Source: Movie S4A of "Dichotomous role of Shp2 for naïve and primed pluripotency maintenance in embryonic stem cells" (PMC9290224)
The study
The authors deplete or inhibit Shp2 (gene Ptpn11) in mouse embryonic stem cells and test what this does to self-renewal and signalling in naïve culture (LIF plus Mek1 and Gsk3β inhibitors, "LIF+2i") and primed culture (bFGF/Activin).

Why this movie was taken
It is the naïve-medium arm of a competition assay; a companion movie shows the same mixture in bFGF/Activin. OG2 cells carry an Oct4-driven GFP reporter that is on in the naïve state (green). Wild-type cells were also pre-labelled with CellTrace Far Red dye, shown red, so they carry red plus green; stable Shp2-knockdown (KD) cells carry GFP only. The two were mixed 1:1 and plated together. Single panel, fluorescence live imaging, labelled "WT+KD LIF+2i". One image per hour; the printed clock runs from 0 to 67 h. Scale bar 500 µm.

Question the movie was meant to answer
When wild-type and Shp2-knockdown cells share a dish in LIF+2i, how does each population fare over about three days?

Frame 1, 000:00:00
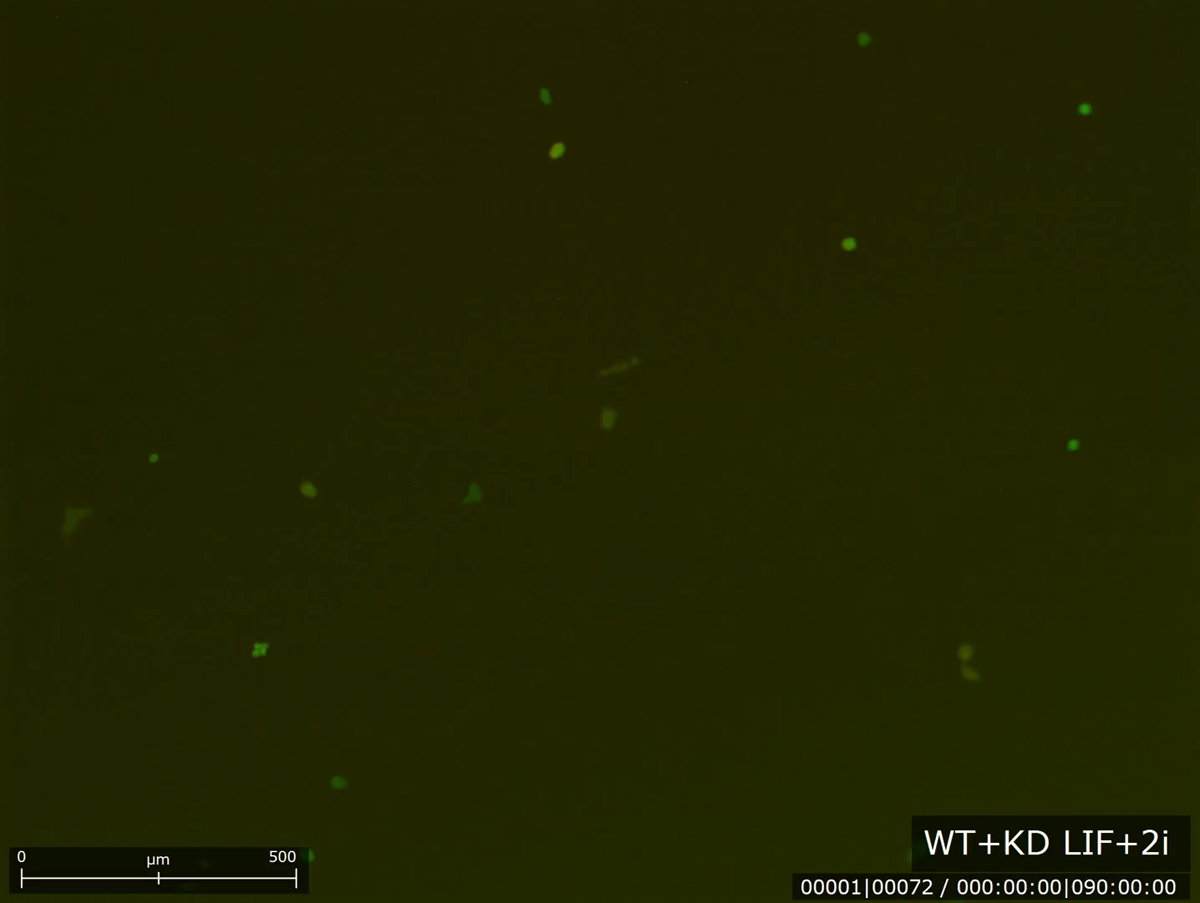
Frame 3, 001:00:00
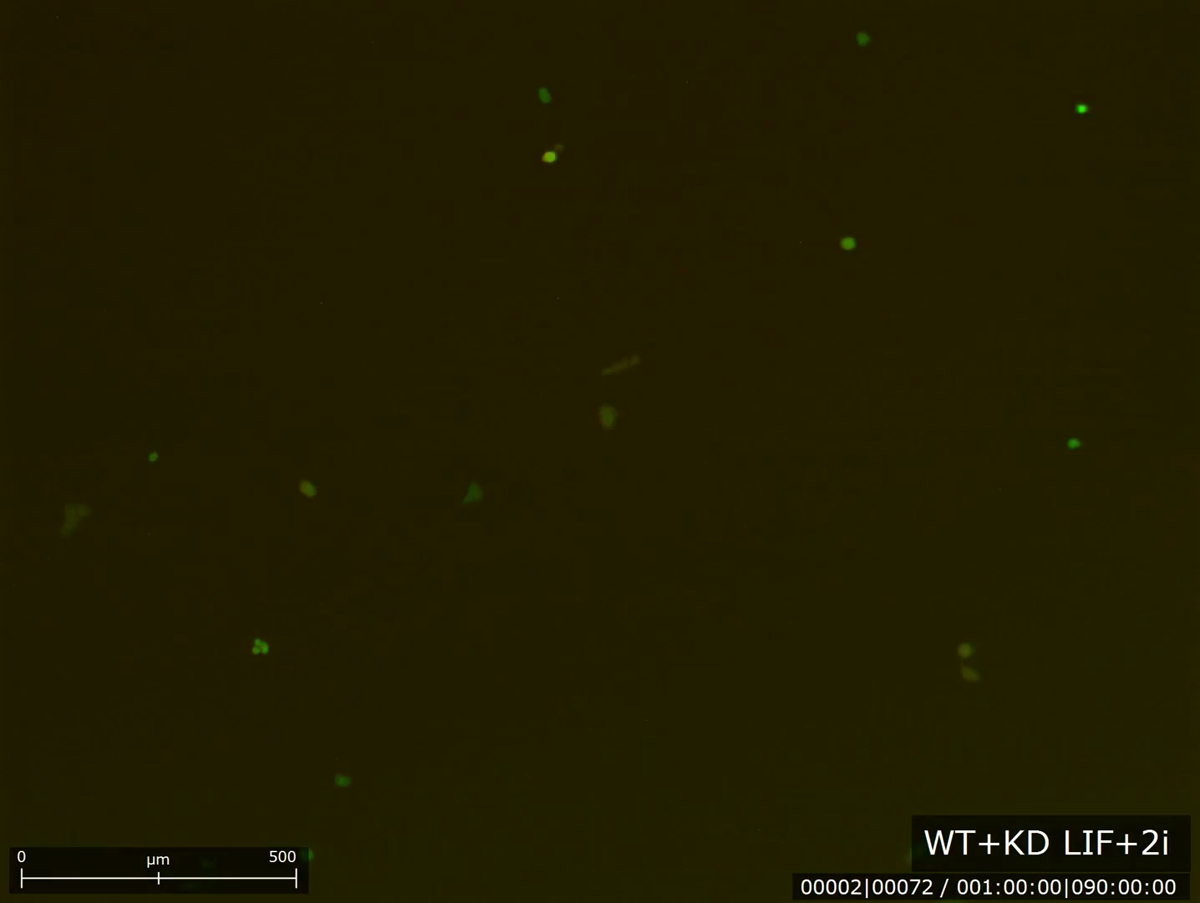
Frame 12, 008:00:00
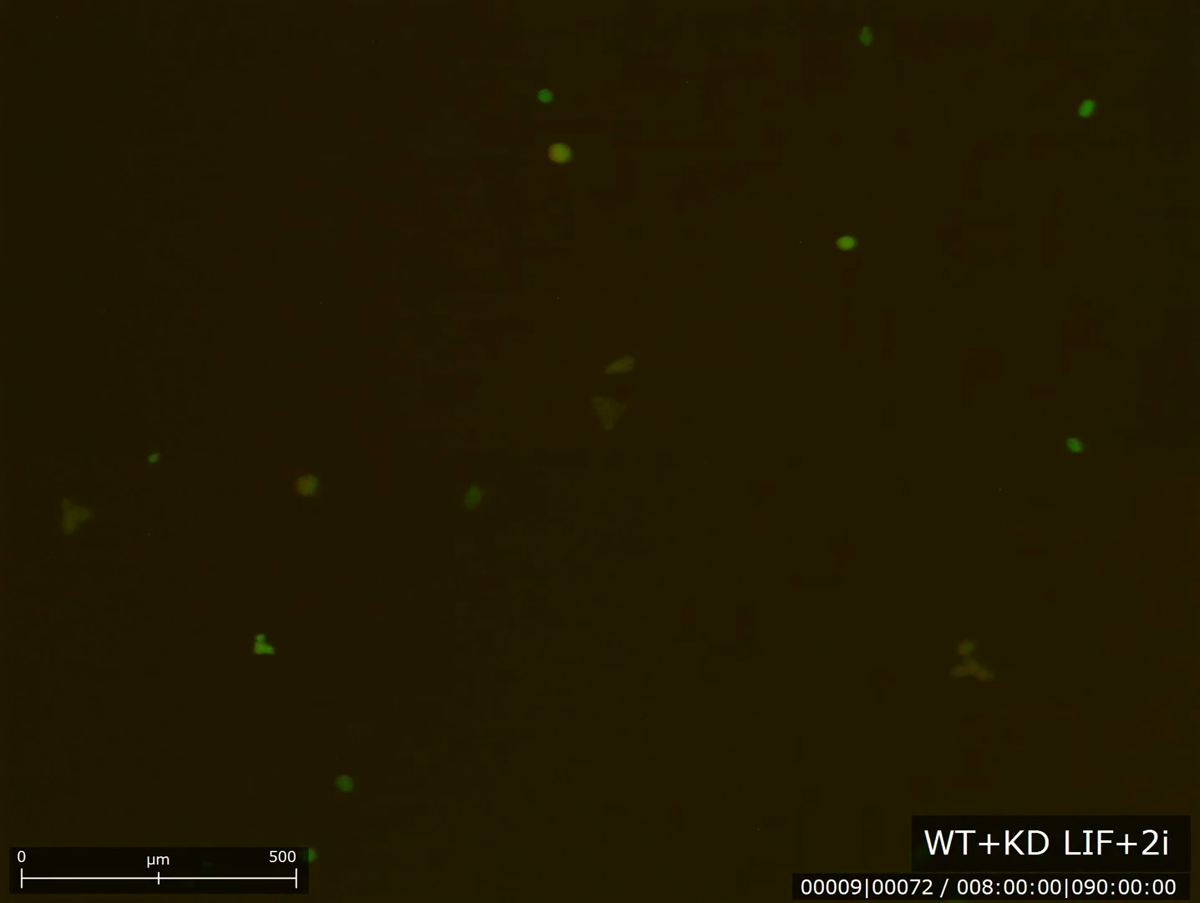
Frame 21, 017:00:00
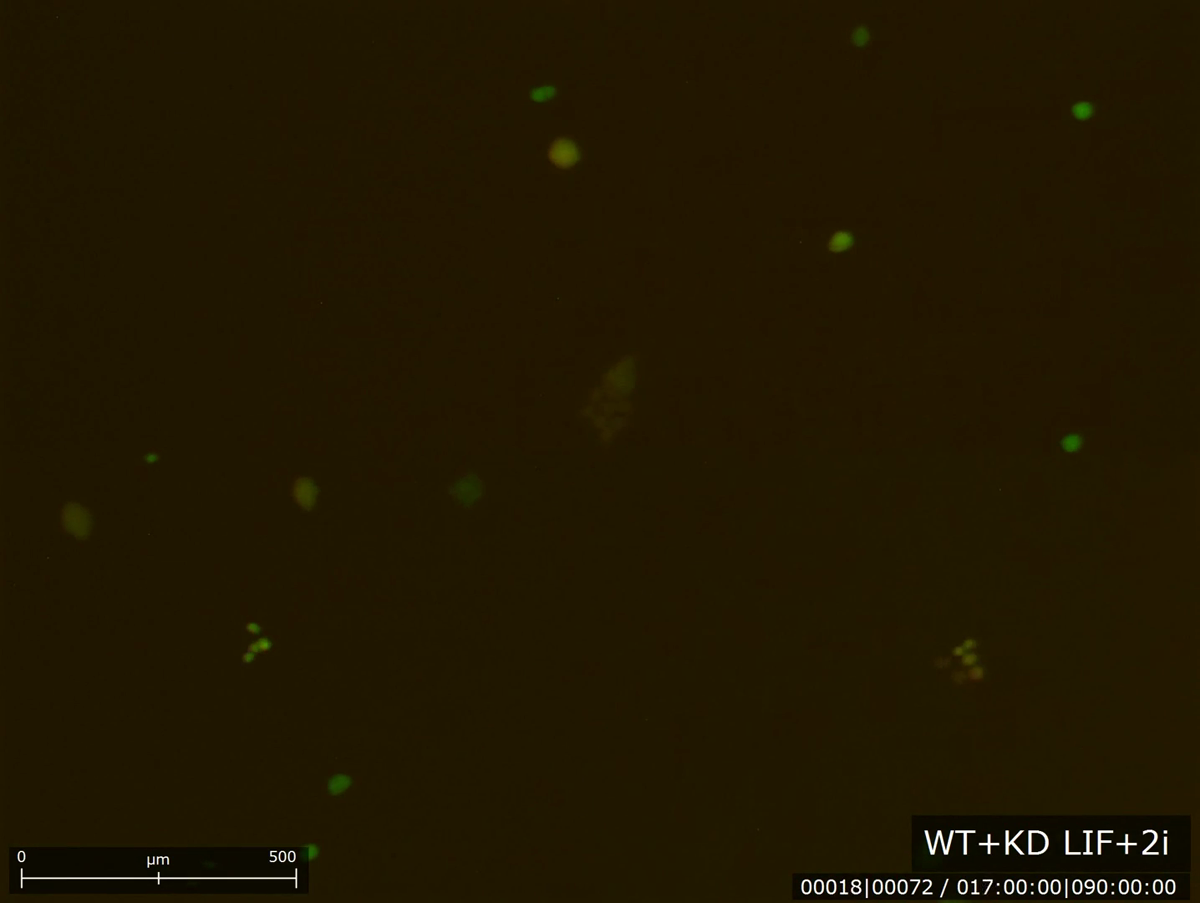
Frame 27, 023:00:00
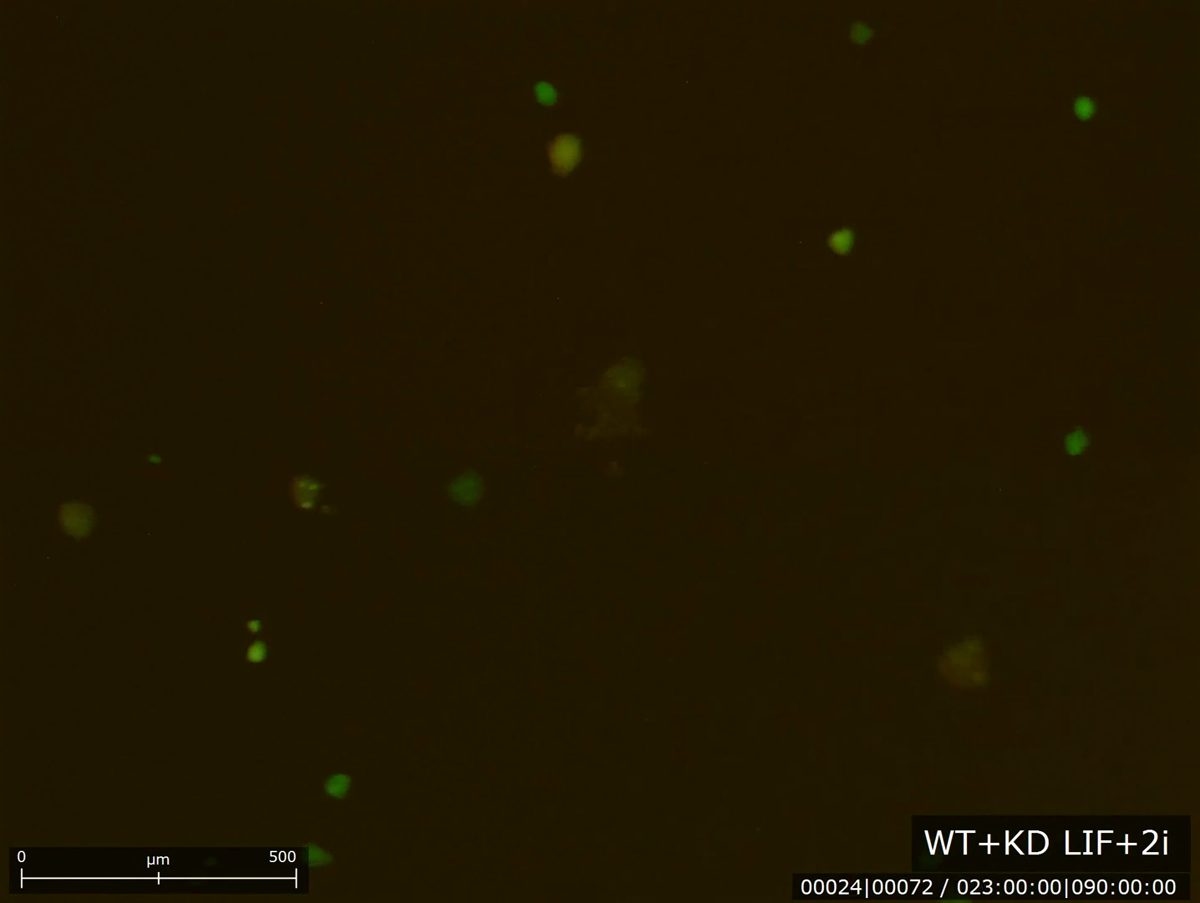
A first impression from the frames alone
A dim, flat GFP-only founder turns into a bright compact dome, while dim, flat double-labelled founders stay broad. Frames: this presumed knockdown founder starts as a dim triangle and stays dim and angular to about 23 h. It becomes oval and brighter around 27-34 h, is round by 43 h, and is among the brightest domes after 51 h. Dim, angular double-labelled founders in the same dish become broad sheets or ragged patches. Known: LIF+2i favours domed, Oct4-high naive colonies. Inference: without Shp2, flat Oct4-low cells may revert to the naive dome more readily, through stronger STAT3 or lower integrin-Src adhesion signalling that the Mek1 inhibitor does not reach. There is only one clear knockdown case, and thickening alone would raise projected GFP.

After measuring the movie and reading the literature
One flat Shp2-depleted founder rounds into a dome
One dim, flat stem-cell founder without dye (presumed Shp2-depleted) rounds up and brightens over 67 hours, but only 3 of 7 such founders did so across three movies, and its total reporter gain lies within the range of three dim normal founders beside it.

Reversion could not be tested directly: there is no height, per-cell GFP, state marker or rescue. The one available test, total GFP in the same dish, went against it.

What is seen is one founder. A dim green triangle without dye, presumed Shp2-knockdown, rounds up on the second day in LIF+2i and ends as a bright compact disc, area 285 to 4,148 px, mean GFP 19 to 120. Three dim double-labelled founders spread instead. Yet total GFP rose 91-fold in the knockdown and 112-, 82- and 56-fold in those three. The left-margin wild-type founder matches it at start and end, with 2.7 times the area. Fixed apertures agree during the conversion, 2.97 against 3.02 doublings, although the right patch and two other double-labelled colonies gained less, 2.43, 2.55 and 1.09. A display step near frame 55 flatters the late brightening.

The conversion is not general. Counting flat or dim founders by eye, 3 of 7 knockdown ones ended compact: 1 of 2 in this movie (the other, beside the scale bar, became a ragged sheet), 1 of 2 in S2B (the edge one stayed dim) and 1 of 3 in S3C (two stayed broad). None of 6 wild-type ones did. That difference is suggestive only. Some wild-type brightfield colonies also kept smooth edges while spreading.

One measurement opposes a purely geometric reading. In the single-genotype S2 movies, total GFP rose 43-48-fold in 4 of 5 knockdown founders and 24-fold in the fifth, against 10-24-fold in 4 wild-type ones (arithmetic). Exposure and cropping may contribute, but a real gain in the knockdown line is possible. It is not specific to flat founders: the dim one gained as much as the brighter ones. All four undyed wild-type colonies lost roundness, so dye toxicity is not the sole cause.

The source paper states that knockdown colonies are clear domes with increased GFP and shows it (Figs 2B, 2D, 3A). Its competition figure, 3C, plots GFP area. Additional file 1 was unavailable. Nearest earlier work, PMC2655646, describes Shp2-null ES clones as densely packed and smooth-edged. C3G loss gives compact raised colonies with raised pSTAT3, low pERK and weak adhesion (PMC8372029). What remains new is one founder's hourly history.

Verdict: a true, ordinary example of a reported colony phenotype. Stat3, adhesion and Shp2 specificity are untested; the knockdown line came from single-colony selection.

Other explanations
1. State reversion, Oct4-low to naive, because of missing Shp2 (10%). For: shape change; larger total GFP gain in S2 KD. Against: total GFP in the main movie; only 3 of 7 flat/dim KD founders compact; dim and brighter KD founders gain alike in S2. 3 of 7 against 0 of 6 is itself weak (one-sided Fisher about 0.12, post hoc, scored by eye).
2. A general, modest rise in Oct4-GFP in the KD line plus compactness (about 20%, separate from the 65% above). For: S2 totals; paper's Fig. 2B. Against: totals within the WT range in the main movie.
3. Clonal difference: KD cells came from single-colony selection. Not testable in these movies and compatible with all of the above.
4. Dye toxicity: 0 of 4 undyed WT in S2A stayed round; rejected as sole cause.
5. Gain or focus change: adds to the jump at frames 55-57, does not make the shape change.
6. Misassigned genotype: unlikely, no red from frame 1, but genotype rests on dye absence only.

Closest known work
Nearest: PMC9290224 (source, opened): same dome and brighter GFP in KD; left as new is only the hourly history of one founder.
PMC2655646 (opened): Shp2-null mouse ES clones densely packed, smooth outline, pStat3 up, pErk down; standard mESC medium, no tracking found.
PMC8372029 (opened): C3G-null ES cells form compact raised colonies, pSTAT3 up, pERK down, weak adhesion; another gene.
PMC3898852 (opened): restricting spreading sustains self-renewal without Stat3; no Shp2 test in the passages found.
PMC3459098 (abstract only): Stat3 limits resetting of EpiSCs to ground state.
Searches in checks found no tracking of flat-to-dome conversion of Shp2-deficient founders.

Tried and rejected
Dye toxicity as sole cause. Saturation (no clipped aperture pixels at frame 71). Gain step as sole cause. Automated brightfield circularity: the KD movie segmented debris and fragments (n rose from 22 to 40); it gave lower circularity for KD (0.48 against 0.72 in WT at frame 480), the opposite of what the eye sees, and is discarded as invalid, so brightfield has no valid measurement. Brightfield clocks reset mid-file, so no timing taken. Bottom-edge box caught label pixels, discarded. Top-edge dim founder has weak red (R/G 0.09-0.25) and stays ragged; genotype left open, not counted. An earlier wording that the gain is purely geometric was narrowed because of the S2 totals.

